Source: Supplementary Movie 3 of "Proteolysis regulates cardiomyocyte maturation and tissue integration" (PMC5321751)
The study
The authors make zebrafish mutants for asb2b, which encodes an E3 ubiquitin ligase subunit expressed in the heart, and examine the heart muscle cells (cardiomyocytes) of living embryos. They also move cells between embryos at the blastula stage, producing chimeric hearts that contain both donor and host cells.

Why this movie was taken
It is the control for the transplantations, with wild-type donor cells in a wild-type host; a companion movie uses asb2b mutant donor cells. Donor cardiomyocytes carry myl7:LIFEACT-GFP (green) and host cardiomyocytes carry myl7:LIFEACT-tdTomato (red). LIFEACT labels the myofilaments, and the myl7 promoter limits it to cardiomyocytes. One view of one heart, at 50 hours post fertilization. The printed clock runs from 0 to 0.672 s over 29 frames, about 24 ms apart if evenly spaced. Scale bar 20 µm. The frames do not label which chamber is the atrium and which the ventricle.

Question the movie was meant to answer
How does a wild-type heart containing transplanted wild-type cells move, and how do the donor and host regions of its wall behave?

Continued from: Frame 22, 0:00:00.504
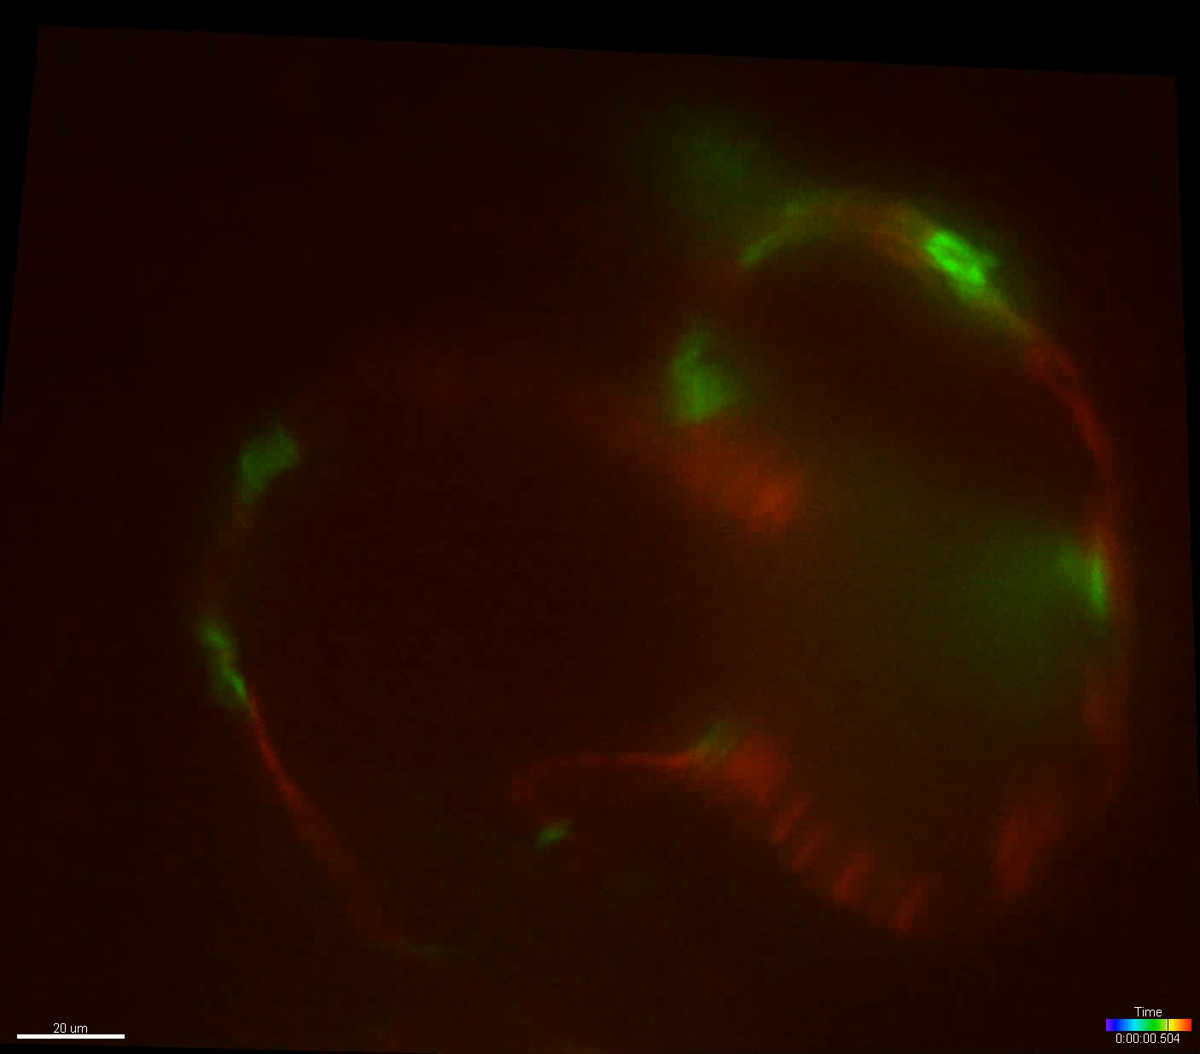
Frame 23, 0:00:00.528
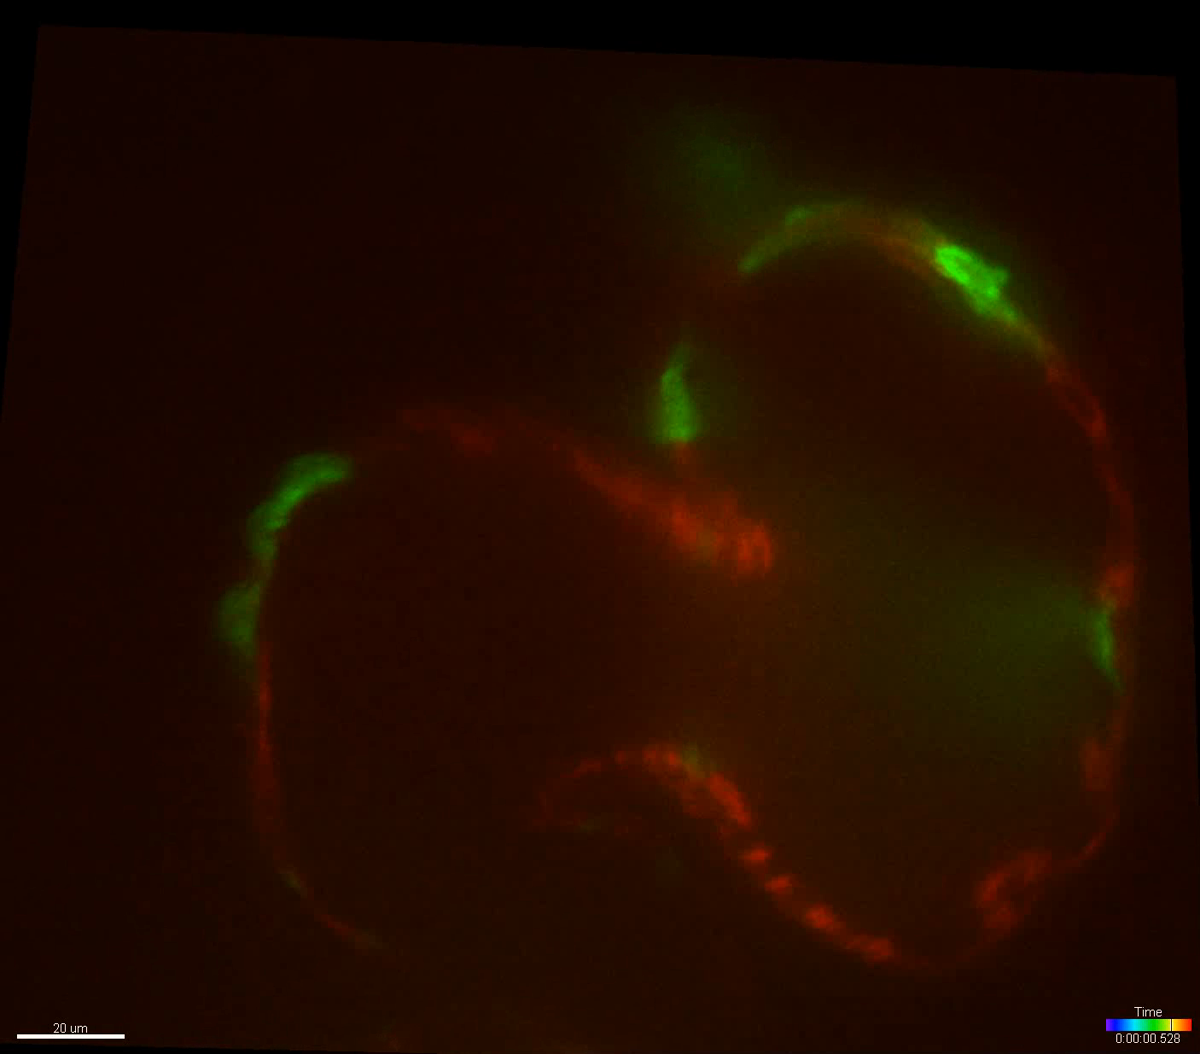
The atrium is finishing its contraction while the ventricle approaches full filling. Host myocardium opposite the donor-rich wall moves about 10 µm further outward, slower than the previous 15 µm. Its smeared cells resolve into discrete blocks whose spacing hardly grows, so this wall is now shifting more than stretching. Thin looped LIFEACT outlines return on the outer wall, suggesting flattened, relaxed cells, and the small donor patch slides about 12 µm along it with host muscle. The large donor patch shifts about 4 µm with little clear change in length.

Both canal lips move another 8–9 µm, but their gap narrows only slightly. The atrial strand beside one lip shortens and becomes beaded, consistent with released tension, contraction or both.

The two atrial donor patches now lie within about 7 µm of each other, their centres having approached by roughly a third, as in the previous beat. This suggests that the wall between them shortened, although the far patch also came into focus. The lower atrial wall swings outward, so rotation contributes.

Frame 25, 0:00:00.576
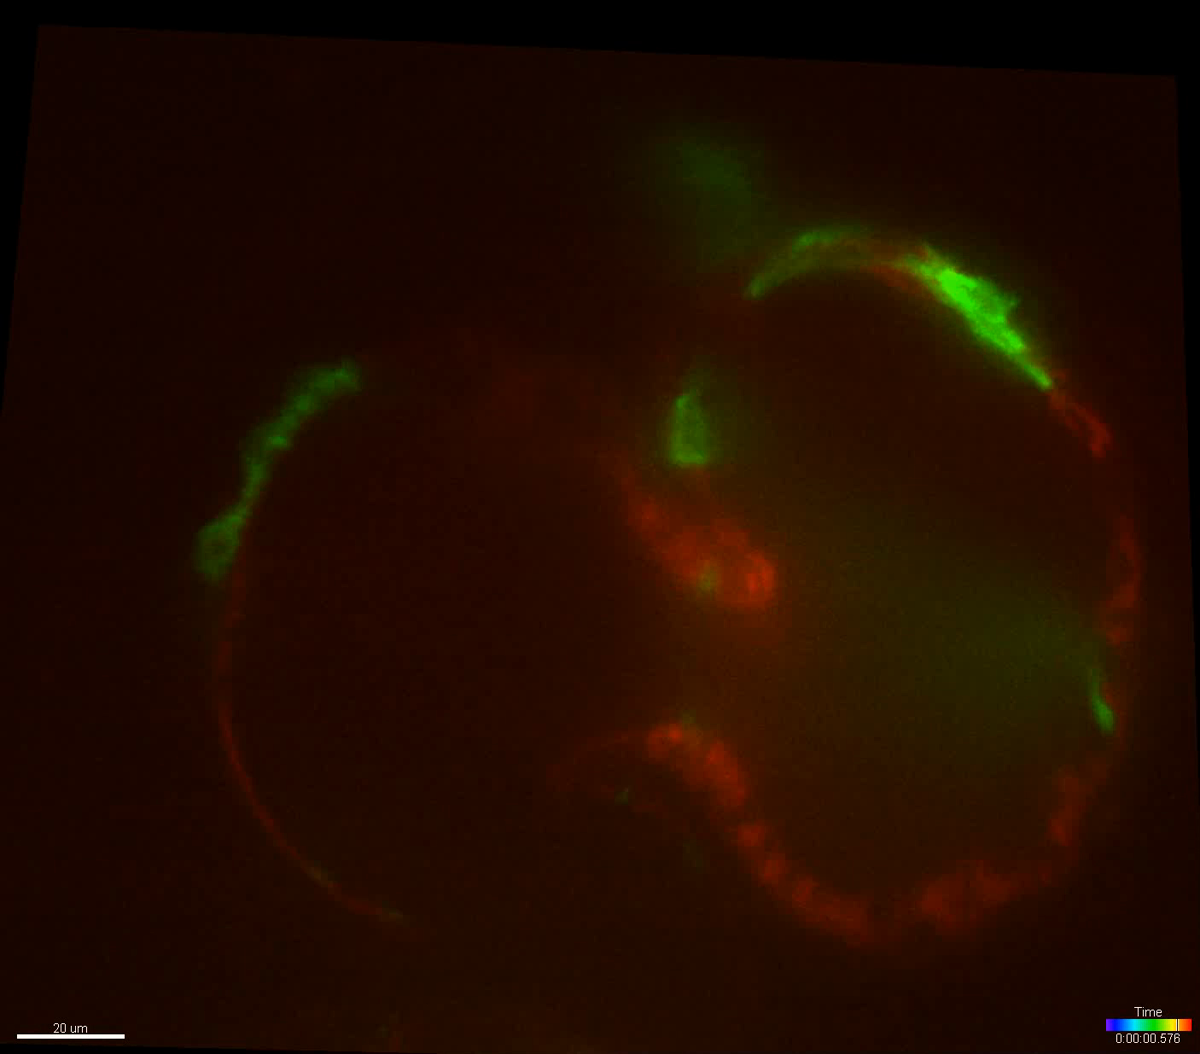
The heart turns over from filling to ejection: the atrium relaxes and widens, the canal narrows, and the ventricle begins its third systole. Host myocardium opposite the donor-rich wall drifts about 2–3 µm outward, then reverses, with its lower part moving roughly 7 µm inward and its beads crowding into a thicker, blurred band in the last 24 ms. Onset comes about 0.26–0.29 s after the last, so rhythm holds.

The canal's host lips close from roughly 31 to 18 µm, mostly before the wall reverses, as in the previous beat. The canal then stayed narrow through ejection, so its muscle may shorten just before the ventricle and remain contracted with it, although rotation remains possible.

The small ventricular donor patch slides about 7 µm, then a further 5 µm in the same direction, toward the host muscle that has started to contract and probably pulls it. The large patch looks at least half as long again, partly because its tail enters focus.

The atrial roof moves about 15 µm outward and the outer wall about 6–7 µm, thinning host and donor muscle together. Donor cells look continuous through a thin neck, so their boundary is hard to judge in this phase.

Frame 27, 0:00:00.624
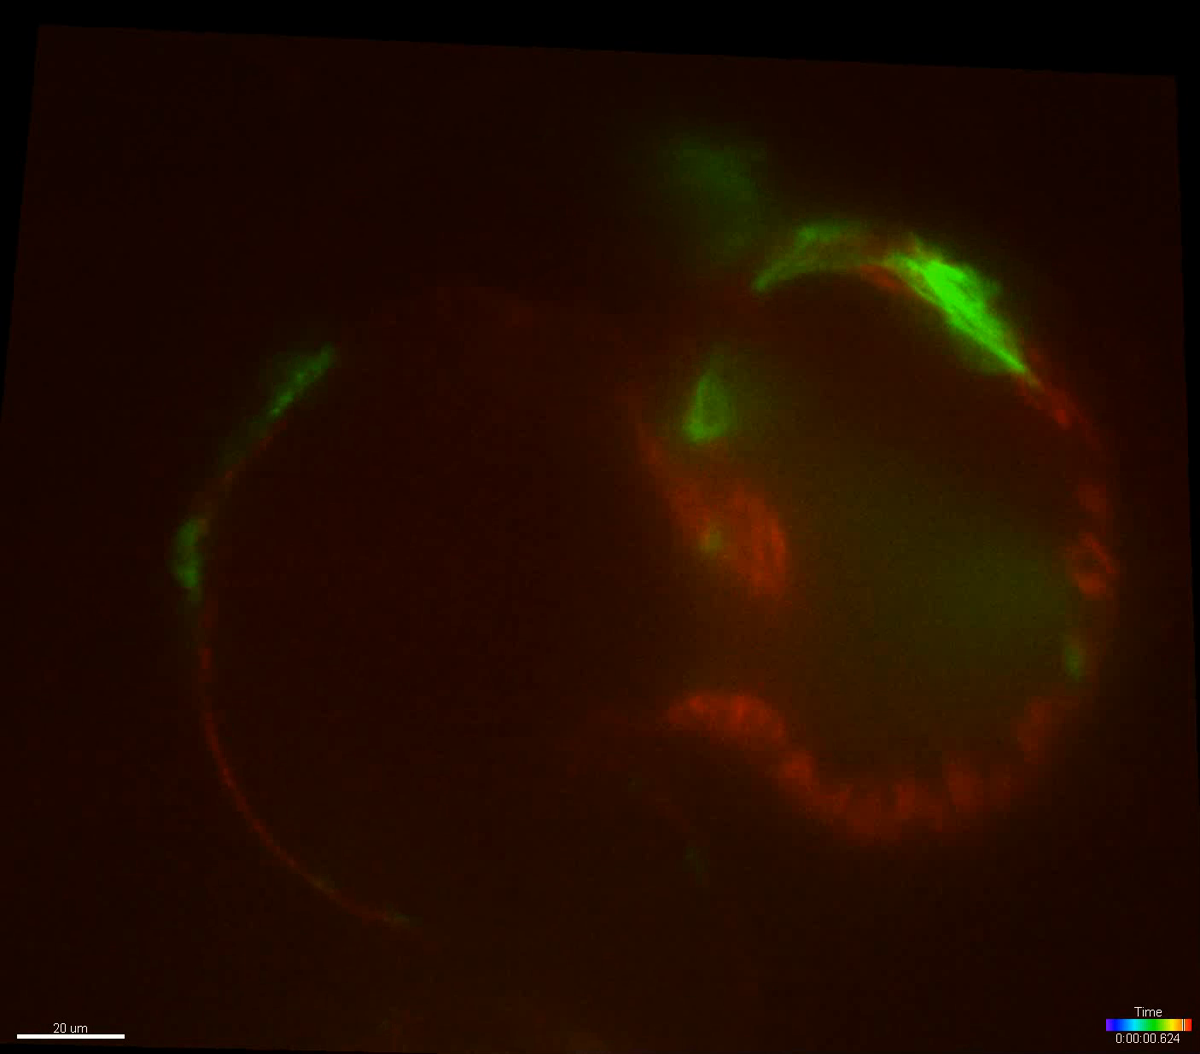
The ventricle is in the fast phase of its third systole while the atrium refills. Host myocardium opposite the donor-rich wall moves inward about 9–10 µm in each 24 ms step, without slowing, and its beads become tall, closely packed blocks, as expected when sarcomeres shorten and cells thicken. This stage matches the one 0.264 s earlier, so the rhythm remains regular.

The small donor patch moves about 4 µm, then about 6 µm with its host neighbours, fading as it probably leaves focus. The large patch's lower end shifts 4–5 µm; its myofilament bundles fan out with little shortening. The same lag in three beats fits local tethering or later shortening, but does not identify which.

Canal muscle and its adjacent donor cell shift about 5–7 µm toward the outflow side.

The atrial wall bulges about 4–5 µm outward. Its donor neck thins, then gives way to thin host muscle between two flattened donor pieces, as last beat, so stretch and focus probably explain their apparent joining and parting.

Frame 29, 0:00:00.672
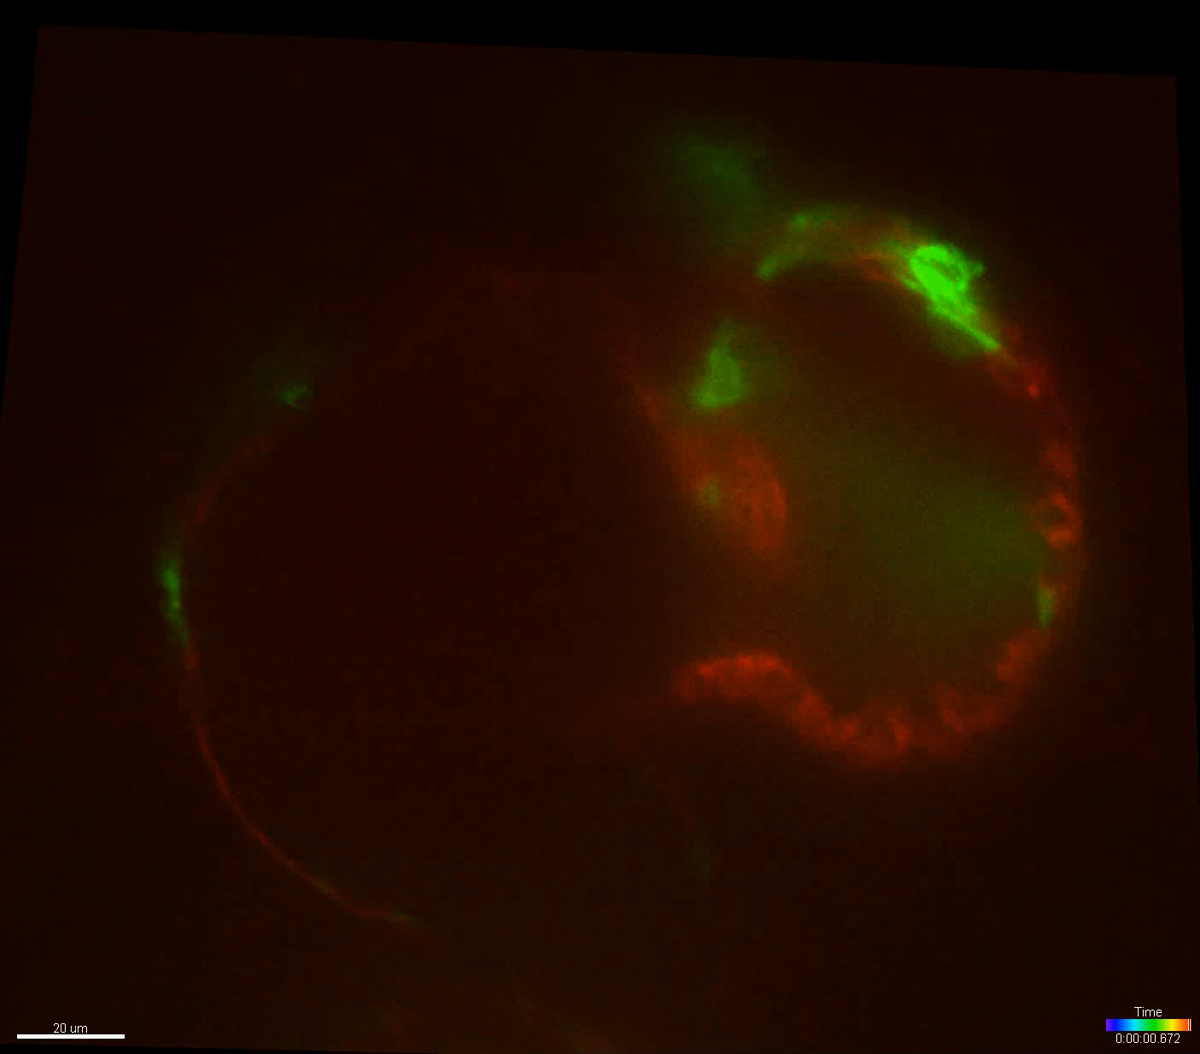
The ventricle moves through mid-ejection of its third systole and begins to slow, at the same stage as about 0.27 s earlier, equivalent to roughly 220 beats per minute. Host myocardium opposite the donor-rich wall moves about 8 µm inward, then 4–5 µm, as its compact cells crowd together. The small donor patch and a nearby host cell each travel about 11 µm, so the donor muscle keeps pace.

The large donor patch shortens by roughly a fifth to a quarter, from its outer-wall end, and its filaments form a loop. This third late shortening favours tethering or later activation over weakness. In other work at 52 hours, the activation wave travels from inflow to outflow and is slow through the canal (PMC5747520), which would fit, but rotation and compression remain possible.

Both canal lips shift about 7 µm toward the outflow side. The atrium still refills: its donor patch bulges 3 µm outward and thins.

Across these beats, wild-type donor patches move and deform with the host wall without visible separation, a baseline for mutant donors, although one focal plane cannot isolate each cell's active force.

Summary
The heart is a two-chambered tube pump whose muscle wall is a mosaic of wild-type donor and host cardiomyocytes. The chambers shorten alternately, repeating about every 0.27 s (roughly 220 beats per minute if the clock is real time). The likely ventricle contracts from near the start to about 0.14 s: its host cells crowd and thicken as the wall moves inward, while the likely atrium fills and stretches thin, mostly by its roof moving outward. At 0.192 s the atrium is near its largest and the ventricle has begun to relax. Atrial contraction with ventricular recoil then refills the ventricle; the atrium is smallest at 0.264 s and already widening at 0.288 s, when the ventricle is fullest. Second ventricular systole begins by about 0.31 s and ends near 0.43 s; atrial contraction follows, starting by 0.48 s and ending near 0.53 s. A third systole starts by 0.576 s and is in mid-ejection at 0.672 s. Donor patches travel and deform with neighbouring host muscle, probably through shared junctions, which are unlabelled here.

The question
The movie answers part of the question clearly: a wild-type mosaic heart beats with a regular one-to-one chamber sequence, and donor muscle moves with the host wall without visible separation. The small ventricular patch tracks its host neighbours from 0.048 to 0.120 s and again from 0.336 to 0.408 s. The atrial donor muscle stretches with the wall at 0.336 s and moves inward with it at 0.216 and 0.480 s.

Whether donor cells contract actively is answered only partly. The large patch appears about 35 µm long at 0.048 and 0.312 s and about 17 µm at 0.216 and 0.480 s, but rotation, a blurred tail and neighbouring pull could contribute. One heart in one plane cannot establish equal force or show how mutant cells differ.

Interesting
The ventricle contracts unevenly and in sequence. Host wall opposite the donor-rich region moves inward early and far, whereas the large donor patch moves little, starts to shorten roughly 25–50 ms later and is most compact about 50 ms after that wall's inward peak. In the companion wild-type calcium movie, the canal and ventricular base are activated before the upper ventricle, so later activation toward the outflow is a likely part of the cause; outflow tethering could add to it. I am confident of the pattern, less of the cause. Calcium imaging with volumetric cell tracking, in chimeras with differently placed grafts, would separate these.

The canal swings in a loop rather than acting as a simple piston. During ejection its lips move mostly toward the outflow side, with a smaller shift into the ventricle; their fastest shift into the ventricle comes as the ventricle relaxes and the atrium starts to contract, and they swing about 15 µm back as the atrium empties. Ventricular shortening may help fill the atrium, but this is a guess: the clearest atrial widening is at its roof. Stopping ventricular contraction optogenetically while measuring atrial inflow would test it.

The canal narrows at the end of atrial contraction, from about 36 to 19 µm between bright edges by 0.288 s and from 36 to 18 µm by 0.576 s. It then stays narrow, reaching about 10 µm in mid-ejection, and reopens only as the ventricle relaxes. Canal muscle contracting just before and along with the ventricle could limit backflow, which is known to be strong at this canal before valves form (PMC2773122). Confidence is moderate to low because rotation could mimic narrowing; three-dimensional imaging with calcium, endocardial and blood-cell labels would help.

